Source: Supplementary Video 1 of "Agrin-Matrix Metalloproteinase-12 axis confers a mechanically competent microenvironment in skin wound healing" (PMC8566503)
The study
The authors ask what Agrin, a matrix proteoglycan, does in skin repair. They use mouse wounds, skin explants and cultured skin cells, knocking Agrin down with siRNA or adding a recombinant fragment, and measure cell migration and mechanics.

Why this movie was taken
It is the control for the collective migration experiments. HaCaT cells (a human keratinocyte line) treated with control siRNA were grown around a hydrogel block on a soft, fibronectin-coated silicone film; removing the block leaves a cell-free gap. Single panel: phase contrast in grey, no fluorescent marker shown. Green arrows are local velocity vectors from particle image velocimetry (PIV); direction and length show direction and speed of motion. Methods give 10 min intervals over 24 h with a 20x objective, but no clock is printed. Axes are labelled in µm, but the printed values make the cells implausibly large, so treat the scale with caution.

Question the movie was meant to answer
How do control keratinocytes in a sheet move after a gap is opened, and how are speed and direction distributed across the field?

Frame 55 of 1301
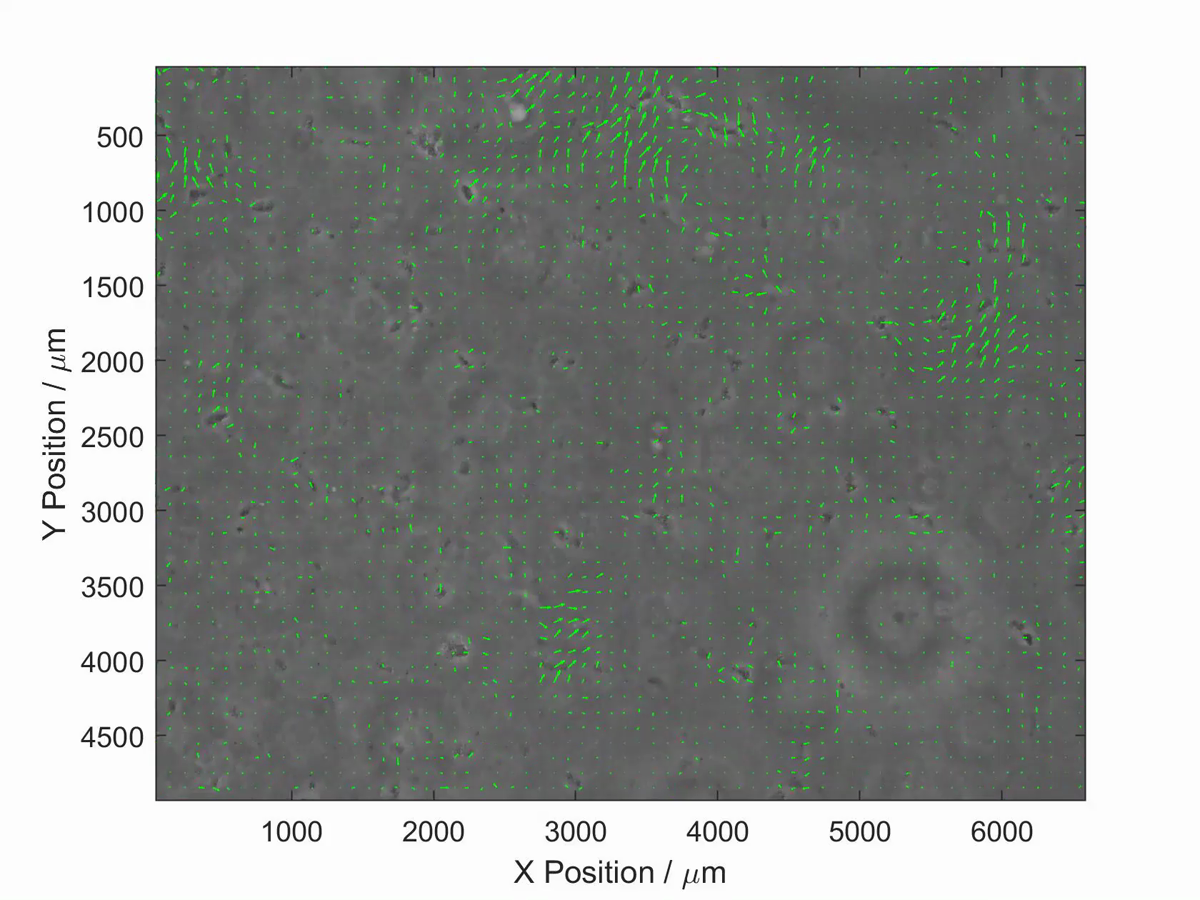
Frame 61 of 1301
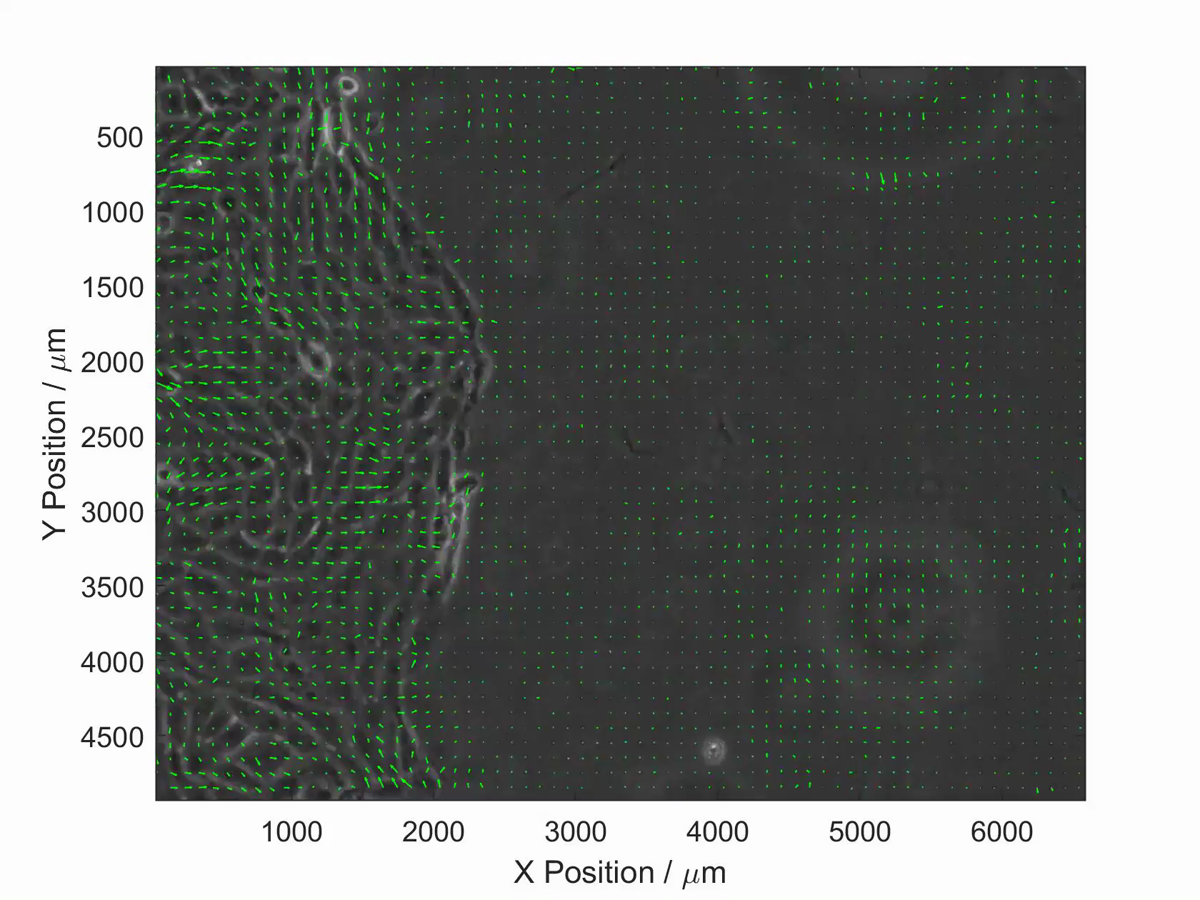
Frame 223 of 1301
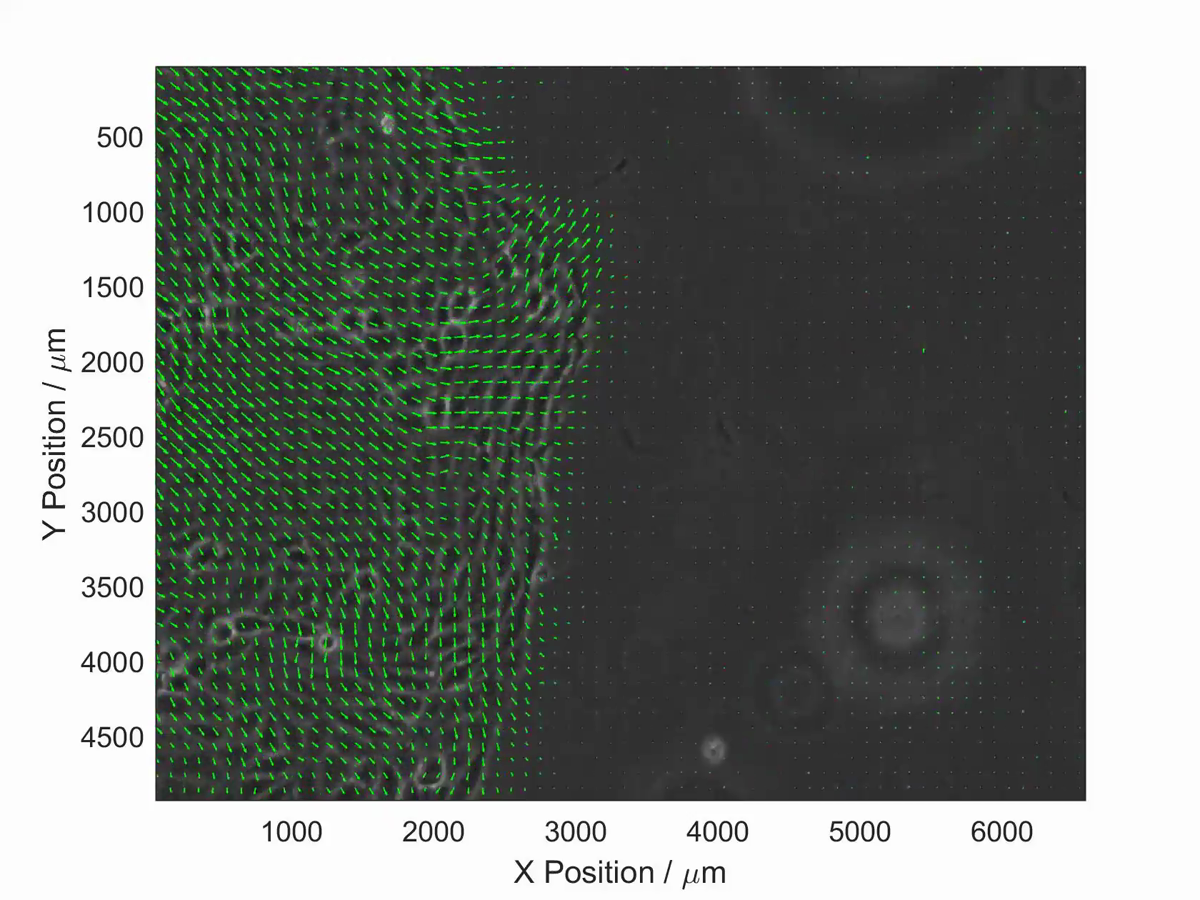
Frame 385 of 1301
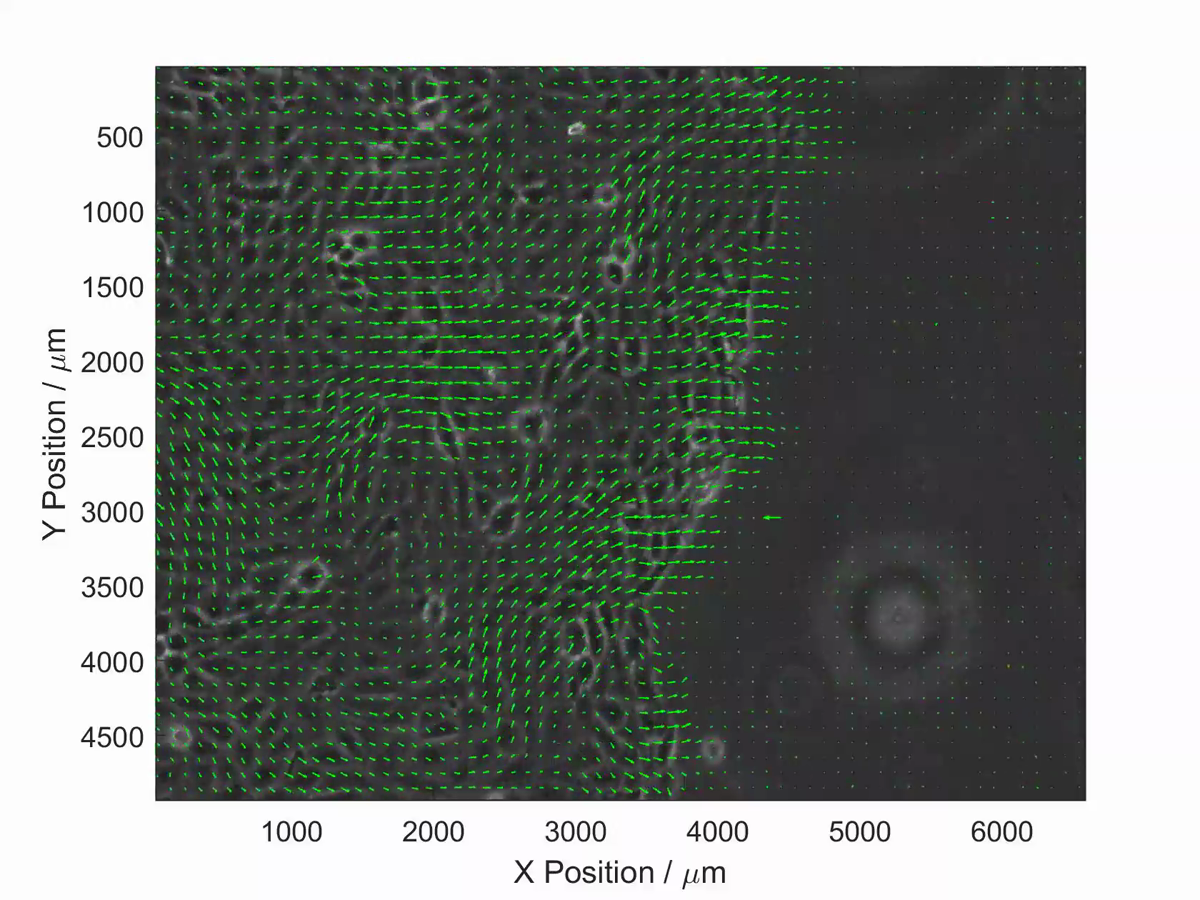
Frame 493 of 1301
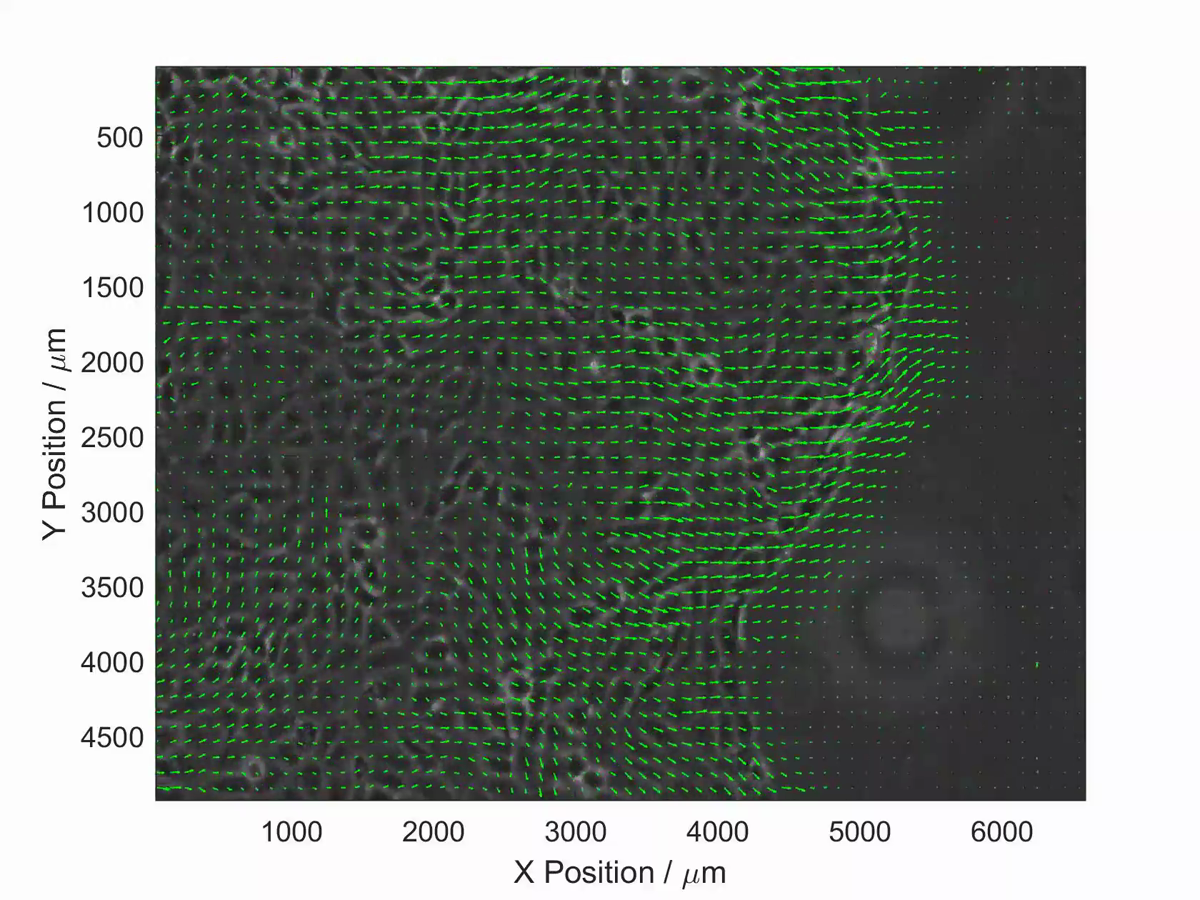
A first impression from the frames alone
The margin breaks out beside, not through, the band of edge-parallel cells. Seen: at 149 narrow cells line the initial broad bulge. By 223-297 the fastest invasion is at an upper shoulder rather than at the original most protruding point, while the band persists below and lags. At 334 streams break out at the upper edge and lower corner, with the banded stretch between them behind. Later, at 519-667, the lagging lower margin again carries thin outlines parallel to the edge. The rule is not absolute: at 493 and 571 oblique narrow cells also move fast. Inference: the band may restrain the edge as a cable-like element or as cells compressed from behind, and gaps in it may choose where the front breaks out. Simple growth of the initial convex bulge would not predict the shift.

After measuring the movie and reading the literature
A slow stretch of wound edge, then catch-up
In one movie of spreading skin cells, a stretch of edge lined by cells lying along the rim briefly fell behind its neighbours and later caught up, but the link between rim-parallel cells and slow movement was not seen in a second control movie.

When a keratinocyte sheet is released into a gap, its margin advances unevenly. The first reader proposed that narrow cells lying along the rim hold it back, so the front breaks out beside them. That needs a repeatable link between alignment and slow advance, and a cutting or actin experiment for cause. The link did not repeat in the one comparable control movie, and cause cannot be tested in phase contrast.

The episode itself is real, once. The front starts as a broad bulge. Between frames 148 and 298 its upper flank gains 222-244 px, the middle about 96-111 and the lower flank 122-130. In 220-298 the slow stretch runs at 3.6-5.1 px per image with well-aligned cells, while the upper shoulder runs at about 14 with little alignment. The most aligned third of the rim is slower than the median at 31 of 38 overlapping times, and alignment slightly precedes slow movement. This evidence favours the first reader.

Several measurements go against a rule. The correlation (r=-0.29) does not clearly exceed a spatial-shift null (p=0.06) and becomes +0.12 after frame 376. Of 15 aligned, slow windows, 12 and then 15 later speed up, and 10 end above the front median. Their alignment drops somewhat as they do so; only 3-4 of 15 are both fast and still well aligned. The lower corner does outrun its neighbour, but part of that neighbour is slow and poorly aligned. In the second siControl movie the most aligned third is faster than the median at 31 of 48 times, and a bright edge-parallel patch is seen near the leading tip. The other four movies are not comparable.

Tissue converges behind the upper part of the slow stretch and extends behind the shoulder, so crowding may flatten the rim cells; that is inference. Edge shape was an attractive alternative, since bulges in published gaps wait for concave neighbours, but convexity did not predict slow advance here, and controlling for it left the alignment correlation unchanged. Follower-selected leaders, with a peripheral cable breaking, remain possible.

The source paper describes this movie as homogeneous flow with vortices, plots mean velocity and traction, and shows actomyosin cables at scratch edges that it says support migration. I found no plot of rim orientation.

What remains is one transient episode in one of two control movies. The restraining role is untested and, as a general rule, unsupported.

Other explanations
(1) Restraining contractile rim, about 20%. For: order leads slowing in this movie; speed rises as order falls; 31 of 38 times in the expected direction; peripheral cables break at induced leaders in MDCK. Against: Video 4 goes the other way, late reversal, no cable visible in phase contrast; source paper links cables to better migration.
(2) Edge geometry (convex waits, concave catches up), about 15%. For: flanks gain more than the bulge in 148-298. Against: regression finds no such effect: r(speed, convexity)=+0.11 to +0.18 for 148-370 and +0.29 to +0.32 for 300-370, the wrong sign; partial order-speed given convexity stays -0.29. Edge position also hardly predicts speed (-0.03 at 6 images, -0.19 at 20).
(3) Follower-driven breakout, about 15%. For: tissue extends behind the shoulder. Against: deep flow is faster behind y=300-350 than behind the shoulder. Traction not measured here.
(4) Arrow or segmentation artefact, about 5%. Against: shifted-mask control, band visible.

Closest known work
PMC6110746 (passages opened): MDCK leaders are selected by follower traction; a forced leader transiently breaks the peripheral actin cable. Same: uneven breakout of a sheet. Differs: forces and actin measured; no rim-orientation test.
PMC4510701 (passages opened): edges protruding into a gap slow or halt until concave neighbours catch up; concave edges carry continuous cables and move faster. Same: a bulge slows while neighbours advance. Differs: my convexity regression does not reproduce it.
PMC12527913 and PMC4831833: abstract openings only, on curvature and initial confinement shape.
Reffay 2014: seen only as a reference; a recalled lead on cables and leaders, not opened.
Left as new: only a phase-contrast description of one HaCaT episode.

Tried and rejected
Curvature as the explanation: tested and not supported. My earlier reading that the stretch accelerated with alignment largely kept was too strong: only 4 of 15, then 3 of 15, windows met both criteria. First edge segmentations were pushed out by arrow haze or lost the lower margin; replaced. Video 4 edge wrong near debris at frames 59-87; used from 115. Frames 1-55 are a bright, different-looking view, excluded; images update unevenly until about frame 211, so early speeds are averages.

